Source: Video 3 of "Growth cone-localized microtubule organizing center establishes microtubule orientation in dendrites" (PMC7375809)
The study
The authors image a single sensory neuron, PVD, in living C. elegans larvae as its processes first grow out, and ask how microtubules come to be arranged in its dendrite.

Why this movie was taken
It tests the role of GIP-1/GCP3, a core component of the γ-tubulin ring complex, which nucleates microtubules. The animal is labelled "GIP-1 KD": endogenous GIP-1, tagged with ZF and GFP, is degraded in the PVD lineage by expressing ZIF-1 there. Endogenously tagged EBP-2::GFP marks growing microtubule plus ends, seen as moving spots (comets). The single panel appears in inverted grey, so signal is dark; the black outline presumably traces PVD. The paper's figures put anterior left and ventral down, presumably so here. Fluorescence outside PVD, such as gut granules, is unrelated. Animals were immobilised with levamisole; the methods give 200 ms between acquisitions. The printed clock runs from 0.0 to 15.0 s. The white scale bar's length is not stated for the movie.

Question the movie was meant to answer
Where do EBP-2 comets appear, and in which direction do they travel, in an outgrowing dendrite when GIP-1 is depleted?

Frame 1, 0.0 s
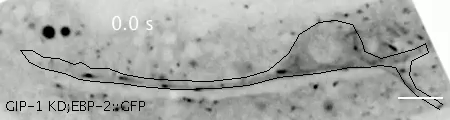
PVD is a sensory neuron caught here during outgrowth. Its soma surrounds a pale nucleus that largely excludes EBP-2::GFP. A long anterior process, the dendrite, runs forward from it, and on the other side short processes diverge, one posterior and one ventral, the latter probably the axon. Microtubules inside serve as tracks for motors, so their polarity determines where cargo goes. Earlier work showed that microtubules in PVD's mature anterior dendrite are mostly minus-end-out, whereas the axon is plus-end-out. EBP-2 binds only growing plus ends, so a comet moving toward the soma reveals a minus-end-out microtubule, and one moving toward the tip a plus-end-out one. Because γ-tubulin complexes nucleate new microtubules, removing GIP-1 tests whether they supply and orient this array.

Microtubule growth has apparently not been abolished: several compact EBP-2 spots lie along the dendrite, including a strong elongated one where it joins the soma, and fainter spots lie near the posterior branch point. The distal-most dendrite holds no comparably strong spot, but one instant cannot show that nucleation is missing there. Nor does it reveal direction or whether every spot is a comet; residual tagged GIP-1 could also contribute. The bright streak just outside the outline probably belongs to neighbouring tissue.

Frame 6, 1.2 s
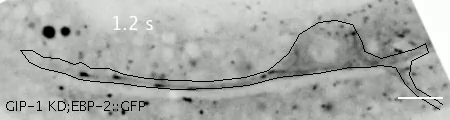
Microtubules in this GIP-1-depleted dendrite are growing away from the soma. The three strong EBP-2 spots along the shaft each advance a short, steady distance toward the tip, and the one at the soma junction moves from the base of the dendrite into the shaft, dimming as it goes. Nearby granules stay put, so the shift is not animal movement. These spots behave as comets on plus-end-out microtubules, the opposite of the polarity known for mature PVD dendrites; I see no clear comet running back toward the soma.

The comet leaving the soma suggests that some microtubules growing into the dendrite start in or near the cell body, though its nucleation site isn't visible. Its dimming could mean slowing growth, loss of EBP-2 or a shift out of focus. A small spot just ahead of it by 0.9 s may be a separate comet. The distal-most dendrite still shows no strong comet, but 1.2 s is too short to call it inactive.

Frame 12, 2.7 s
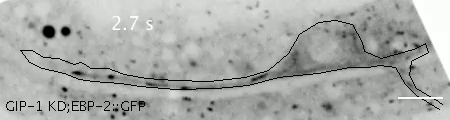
Microtubules are still growing from the soma side into the dendrite, now as a closely spaced pair. The small spot ahead of the soma-junction comet keeps its own steady course, so it is indeed a separate comet. The stronger comet follows it into the shaft, and by 2.7 s the two form one elongated streak, while the EBP-2 streak behind them at the soma base fades. The earlier dimming was therefore transient, not the end of growth. Two microtubules on nearly the same path could be travelling along a shared bundle, though that is a guess.

Farther out, all three shaft comets continue tipward; the third keeps advancing even as its EBP-2 signal dips at 2.7 s. A weaker spot behind it, close to the shaft's ventral edge, moves tipward too and follows the shaft's curve, so it is probably a fourth plus-end-out microtubule in PVD. I see no clear soma-directed comet, and the outermost dendrite still lacks a strong one. Some spots just ventral to PVD shift the opposite way, probably comets in neighbouring tissue, which argues against whole-animal drift.

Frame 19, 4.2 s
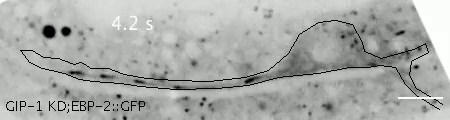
Microtubules keep growing plus-end-out along the GIP-1-depleted dendrite, but not all at one pace. The third shaft comet is a compact EBP-2 streak again and moves farthest of the three, gaining slightly on the next one ahead, so its microtubule kept growing through the brief dip in signal. The front of the outermost comet slows to roughly half its earlier pace while the streak draws out: this microtubule has probably slowed, or two plus ends overlap there. The weaker comet along the ventral edge of the shaft strengthens and keeps moving tipward along the shaft's curve, which favours a fourth microtubule in PVD over neighbouring tissue.

Near the soma, the paired comets continue tipward as one dense streak. I still see no clear comet running back toward the soma, nor one starting in the far distal dendrite. Behind the nucleus, an EBP-2 streak appears along the ventral side of the soma and moves toward the posterior branch point, probably a microtubule growing outward. Spots also sharpen in the posterior soma and near the base of the posterior process, but their direction is unclear and some may belong to overlying tissue.

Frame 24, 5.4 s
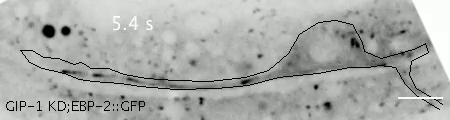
Microtubules continue growing away from the soma on both sides of this GIP-1-depleted cell. In the dendrite, the three distal shaft comets advance by similar distances. The outermost EBP-2 streak resolves into two spots from about 5.1 s, one moving on and one left behind, so its drawn-out shape probably held two plus ends, of which one has stalled. The merged pair near the soma continues tipward, but more slowly. The weaker comet near the ventral edge of the shaft dims yet keeps its steady tipward course, as a growing microtubule in PVD would.

Behind the nucleus, the EBP-2 streak along the ventral side of the soma continues toward the posterior branch point, probably growing toward the posterior process or axon. Two spots in the posterior soma intensify side by side, and the one nearer the rear margin has just begun to shift rearward: either a plus end starting outward or one growing through the focal plane. No clear soma-directed comet appears in the dendrite, and none starts ahead of the outermost one.

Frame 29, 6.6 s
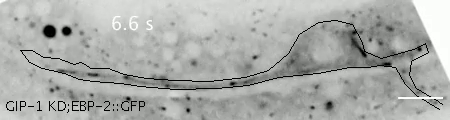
Microtubules are growing out of the back of the PVD soma too. One of the two spots in the posterior soma travels steadily along the rear margin toward the neck of the posterior processes, stretching into a long EBP-2 streak, with the second spot probably contributing to its tail. The leading spot, at least, is a comet. The branch-point comet creeps a little farther outward and strengthens, but which process it will enter is unclear.

In the dendrite, the near-soma comet barely moves until about 6.0 s, then advances as a compact spot, leaving weaker EBP-2 signal behind. The merged pair has probably separated, with one microtubule outpacing the other. The three distal comets move tipward only slightly, and the outer two dim, consistent with slower growth or focus loss. The comet near the ventral edge of the shaft continues at about its earlier pace.

No comet clearly runs toward the soma. Growth from the soma thus persists after GIP-1 depletion, through residual complex or another nucleation route; this movie cannot distinguish them.

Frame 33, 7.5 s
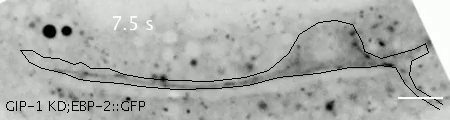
Microtubules keep growing away from the soma in this GIP-1-depleted cell, although EBP-2 at most plus ends weakens. In the dendrite, the near-soma comet moves on tipward and is faint by 7.5 s. The third distal comet covers the most ground of the three even as it fades; the outermost edges forward, and the second resolves into a leading and a trailing spot, probably two plus ends. The strong comets dim together while spots outside PVD sharpen, which points to a small shift in focus rather than several microtubules losing their growing caps at once.

A mid-shaft spot at the dendrite's dorsal edge strengthens in this same interval without moving. It straddles the outline, has sat there since the start and brightens with the spots outside PVD, so it is most likely a structure in overlying tissue, not a site of local nucleation.

The comet along the rear of the soma enters the neck of the posterior processes, its tail thinning and leaving separate spots behind, which supports more than one contributor to the earlier streak. The branch-point comet's leading edge creeps outward, its destination still unresolved. I see no clear soma-directed comet.

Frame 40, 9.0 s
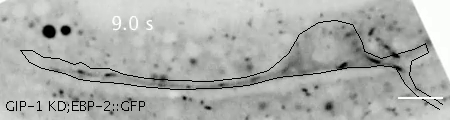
Microtubules growing out of the back of the soma now extend into the bases of the posterior and ventral processes. The comet in the neck strengthens and advances steadily as one long EBP-2 streak. The branch-point comet fades to about 8.4 s, then reappears farther out, rounding the corner into the mouth of the ventral process. That process, probably the axon, is therefore its likely destination, consistent with plus-end-out growth. Along the ventral soma another streak brightens and shifts back and inward, probably a further plus end. A spot at the dorsal edge of the posterior process could belong to PVD or to adjacent tissue, where a separate streak runs toward it.

In the dendrite, the second and third distal comets sharpen and move tipward, mostly before 8.4 s, so their dimming was reversible. A weak near-soma spot also creeps tipward. The stationary mid-shaft spot dims and broadens without a clear comet leaving it, giving no support for nucleation there. I see no clear soma-directed comet.

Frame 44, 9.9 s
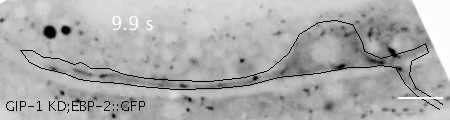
Microtubules continue growing toward the tip of the GIP-1-depleted dendrite, though unevenly. The third distal comet advances steadily; the one ahead stretches into a weaker streak whose front creeps forward. The outermost, nearly lost from view, sharpens again closer to the tip, so that microtubule had kept growing. In mid-shaft, a faint EBP-2 spot with no visible track leading to it strengthens and moves tipward, a further plus-end-out microtubule that either started there or grew into focus. A spot near the dendrite's base becomes compact and strong by 9.6 s but barely moves: a newly started or paused plus end, or something in overlying tissue. I see no clear soma-directed comet.

Behind the soma, the neck comet's front advances while its signal thins and spreads, suggesting EBP-2 loss or plus ends separating. The branch-point comet stays at the mouth of the ventral process, so its entry remains unconfirmed. The ventral soma streak edges forward, then stalls, leaving the earlier reading of a rearward plus end uncertain. The streak outside PVD runs obliquely into the spot on the posterior process, favouring a neighbouring cell as the source of both.

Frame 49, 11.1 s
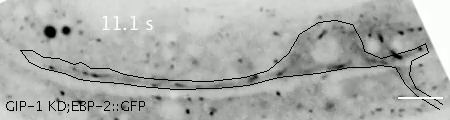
Microtubules are still growing out of the soma side and tipward along the GIP-1-depleted dendrite. The near-base spot holds its place until about 10.8 s, then stretches toward the tip. That fits a paused or newly started plus end resuming growth, though one late elongation cannot show which. Behind it, a weak EBP-2 streak at the soma–dendrite junction sharpens and creeps into the shaft. The mid-shaft comet and the third distal comet keep advancing, while the outermost barely moves. Ahead of the mid-shaft comet, the weaker ventral-edge one reappears farther tipward. I see no clear soma-directed comet.

In the soma, a streak dorsal to the nucleus strengthens and lengthens, with only a slight shift toward the dendrite side, so its polarity is not yet clear. The ventral soma streak stays strong but does not travel.

Behind the soma, the neck signal disperses and the branch-point comet fades at the mouth of the ventral process; its growth into the probable axon remains unshown. The strong oblique streak advances across PVD's outline, and others form behind it in the same patch outside PVD. A wild-type animal from the same study has a dense comet source in the cells just behind the PVD soma, so overlying neighbours remain the likelier origin.

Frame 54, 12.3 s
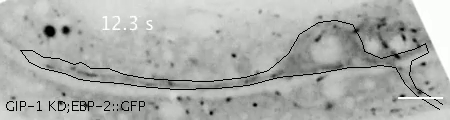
Microtubules continue growing tipward in the GIP-1-depleted dendrite, but with weaker EBP-2 signal. The mid-shaft comet advances, and so does the fainter one ahead of it, the comet seen earlier along the shaft's ventral edge. The weak streak at the soma–dendrite junction creeps farther into the shaft, again pointing to a supply from the soma side. The front of the near-base streak moves tipward while its signal fades, so growth there resumes, at least briefly. The third distal comet draws out, and the outermost fades as it creeps forward. I see no clear soma-directed comet. Beside the nucleus, the dorsal streak moves slowly forward and toward the dendrite side before dimming, perhaps a plus end growing around the nucleus. Beneath the nucleus, the ventral soma streak dims and its signal spreads toward the dendrite.

At the posterior process, the strong oblique streak stalls and weakens while a second follows nearly the same path from outside PVD. Another spot moves out of the process across the outline. Together these favour a neighbouring cell's microtubules. A faint spot appears at the mouth of the ventral process but barely moves, so growth into the probable axon remains unshown.

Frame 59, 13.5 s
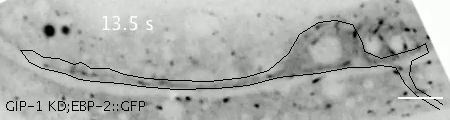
Microtubules keep growing tipward along the GIP-1-depleted dendrite. The mid-shaft comet and the fainter one ahead of it advance, and the streak from the soma–dendrite junction creeps farther into the shaft, sharpening into a compact spot by 13.2 s. The third distal comet's EBP-2 signal breaks into separate spots as its front edges forward and the rearmost spot stays behind, suggesting that several plus ends overlapped there. The outermost comet sharpens again and creeps slowly toward the tip. I see no clear soma-directed comet.

In the soma, a ventral EBP-2 streak re-forms and shifts toward the posterior neck, strengthening the earlier reading of microtubules growing rearward there. The streak beside the nucleus is fainter but keeps moving around its front toward the dendrite, as expected of a microtubule growing along the soma's edge toward the dendrite.

At the posterior process, the first oblique streak fades, while the second reaches PVD's outline without clearly crossing it, still favouring a neighbouring cell. The spot at the mouth of the ventral process sharpens in place, and a stronger one appears just outside the outline, so growth into the probable axon remains unshown.

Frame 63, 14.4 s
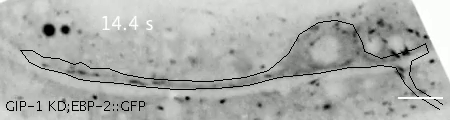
Microtubules in the GIP-1-depleted dendrite keep growing tipward in mid-shaft. The comet there and the one ahead of it both move toward the tip, and the leading one regains strong EBP-2 signal by 14.1 s, so its earlier weakening was reversible. The third distal comet's leading spots shift only slightly and its rearmost spot begins to strengthen without moving, while the outermost creeps on, now close to the tip. Plus ends in the distal dendrite are thus slow while those in mid-shaft still run. The streak near the soma junction draws out with little further travel; ahead of it a faint spot appears in the proximal shaft, perhaps the near-base plus end seen earlier. I see no clear soma-directed comet and none starting beyond the outermost one.

In the soma, the ventral streak and the rear-margin spot dim, so rearward growth gains no new support.

At the posterior process, two streaks, the oblique one and a second farther back, arrive from outside PVD and their fronts now cross its outline. Their origin still favours an overlying neighbour. At the mouth of the ventral process, the inner spot strengthens while the outer thins and slides slightly along the outline: only a hint of growth into the probable axon.

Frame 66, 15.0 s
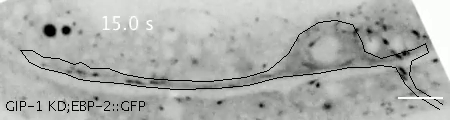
Microtubules now probably grow plus-end-out into the ventral process of the GIP-1-depleted cell. The inner EBP-2 spot at its mouth strengthens, lengthens and advances, while the thinner one beside it slides the same way and lies within the outline by 15.0 s. This upgrades the earlier hint of growth into the probable axon, but the outer spot began outside PVD, so overlying tissue cannot be excluded. The oblique streaks on the posterior process weaken as another spot strengthens on their path outside PVD, still favouring a neighbour.

In the dendrite, the two mid-shaft comets edge tipward together. The third distal comet's leading spots barely move while its rearmost one stays strong, and the outermost fades near the tip. In the soma, a streak ventral to the nucleus sharpens on the dendrite side, where the earlier ventral signal had spread.

No clear soma-directed comet, and none starting near the tip, appeared in 15 s. In a wild-type dendrite from the same study, comets leave a distal site in both directions and most run toward the soma. The difference fits loss of a γ-tubulin-dependent distal source of minus-end-out microtubules, but one animal per condition cannot establish it.

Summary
PVD, a sensory neuron, extends an anterior dendrite and shorter posterior and ventral processes. Motors read their microtubules as polarized tracks, and EBP-2 marks only growing plus ends, so comet direction reports polarity. With GIP-1 depleted in the PVD lineage, microtubules still grew, and in the dendrite they grew tipward. Three strong shaft comets, a weaker fourth along the ventral edge, and one leaving the soma junction moved toward the tip from the start; the last was joined by a second comet by about 2.7 s. The shaft comets could be followed almost throughout, and further plus ends appeared in mid-shaft from about 8.7 s and at the soma junction from about 11.1 s. Behind the soma, a comet travelled along the rear margin from about 5.4 s into the neck of the posterior processes by 9.0 s. By 15.0 s comets were probably entering the ventral process, likely the axon. Streaks crossing the posterior process most likely belong to neighbouring cells. I saw no clear soma-directed comet in the dendrite. Growth therefore continued, probably from residual complex or another nucleation route.

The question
In this GIP-1-depleted dendrite, comets appear at the soma junction and along the proximal and middle shaft, and every clearly tracked one, at least eight, travels toward the tip, meaning plus-end-out microtubules. The leading comet enters the distal dendrite, but none clearly starts there. The 0.0–4.2 s frames show this best; in 9.0–15.0 s the mid-shaft comets still run tipward, while the distal ones are slow. The same study's wild-type movie differs on both points: comets leave a site near the growing tip in both directions, and most run toward the soma. Other work describes the same distal source, made of γ-tubulin-bearing RAB-11 vesicles, in developing PVD (PMC9714909). The movie answers clearly for direction in this animal, and partly for origin: comets already present at 0.0 s have unknown starting points, the late mid-shaft one may have started there or come into focus, and weak ones may be missed. One depleted animal beside one wild type supports, but cannot prove, that GIP-1 loss caused this polarity.

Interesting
1. Plus ends slow in the distal dendrite. The three leading comets all slow as they get there, while two behind them in mid-shaft still travel about three times as fast as the outermost after 10 s. The slowing therefore goes with place, not elapsed time. Tubulin or regulators may be limiting distally, or a barrier may slow growth. Fairly sure of the pattern in this cell, unsure of the cause; kymographs in control and depleted neurons would test it.

2. EBP-2 signal on advancing comets fades and recovers. The main fade, near 7.5 s, hits the outermost, second, third and near-soma comets together while spots outside PVD sharpen, so a focus shift is the best explanation rather than plus-end caps fluctuating. Moderately sure; fast volumetric imaging with a tubulin label would settle it.

3. Comets recur near the soma and sometimes travel in close pairs, as at the dendrite base by 2.7 s; two other streaks split into a moving and a stalled spot. Within the soma, a streak also moves around the nucleus toward the dendrite after 10 s. Repeated growth could come from a somatic nucleation site or rescue of existing microtubules, and pairing could reflect bundles. Fairly sure of recurrence, unsure of cause; test by imaging minus-end proteins such as PTRN-1, depleting PTRN-1 alongside GIP-1, and electron tomography for bundles.

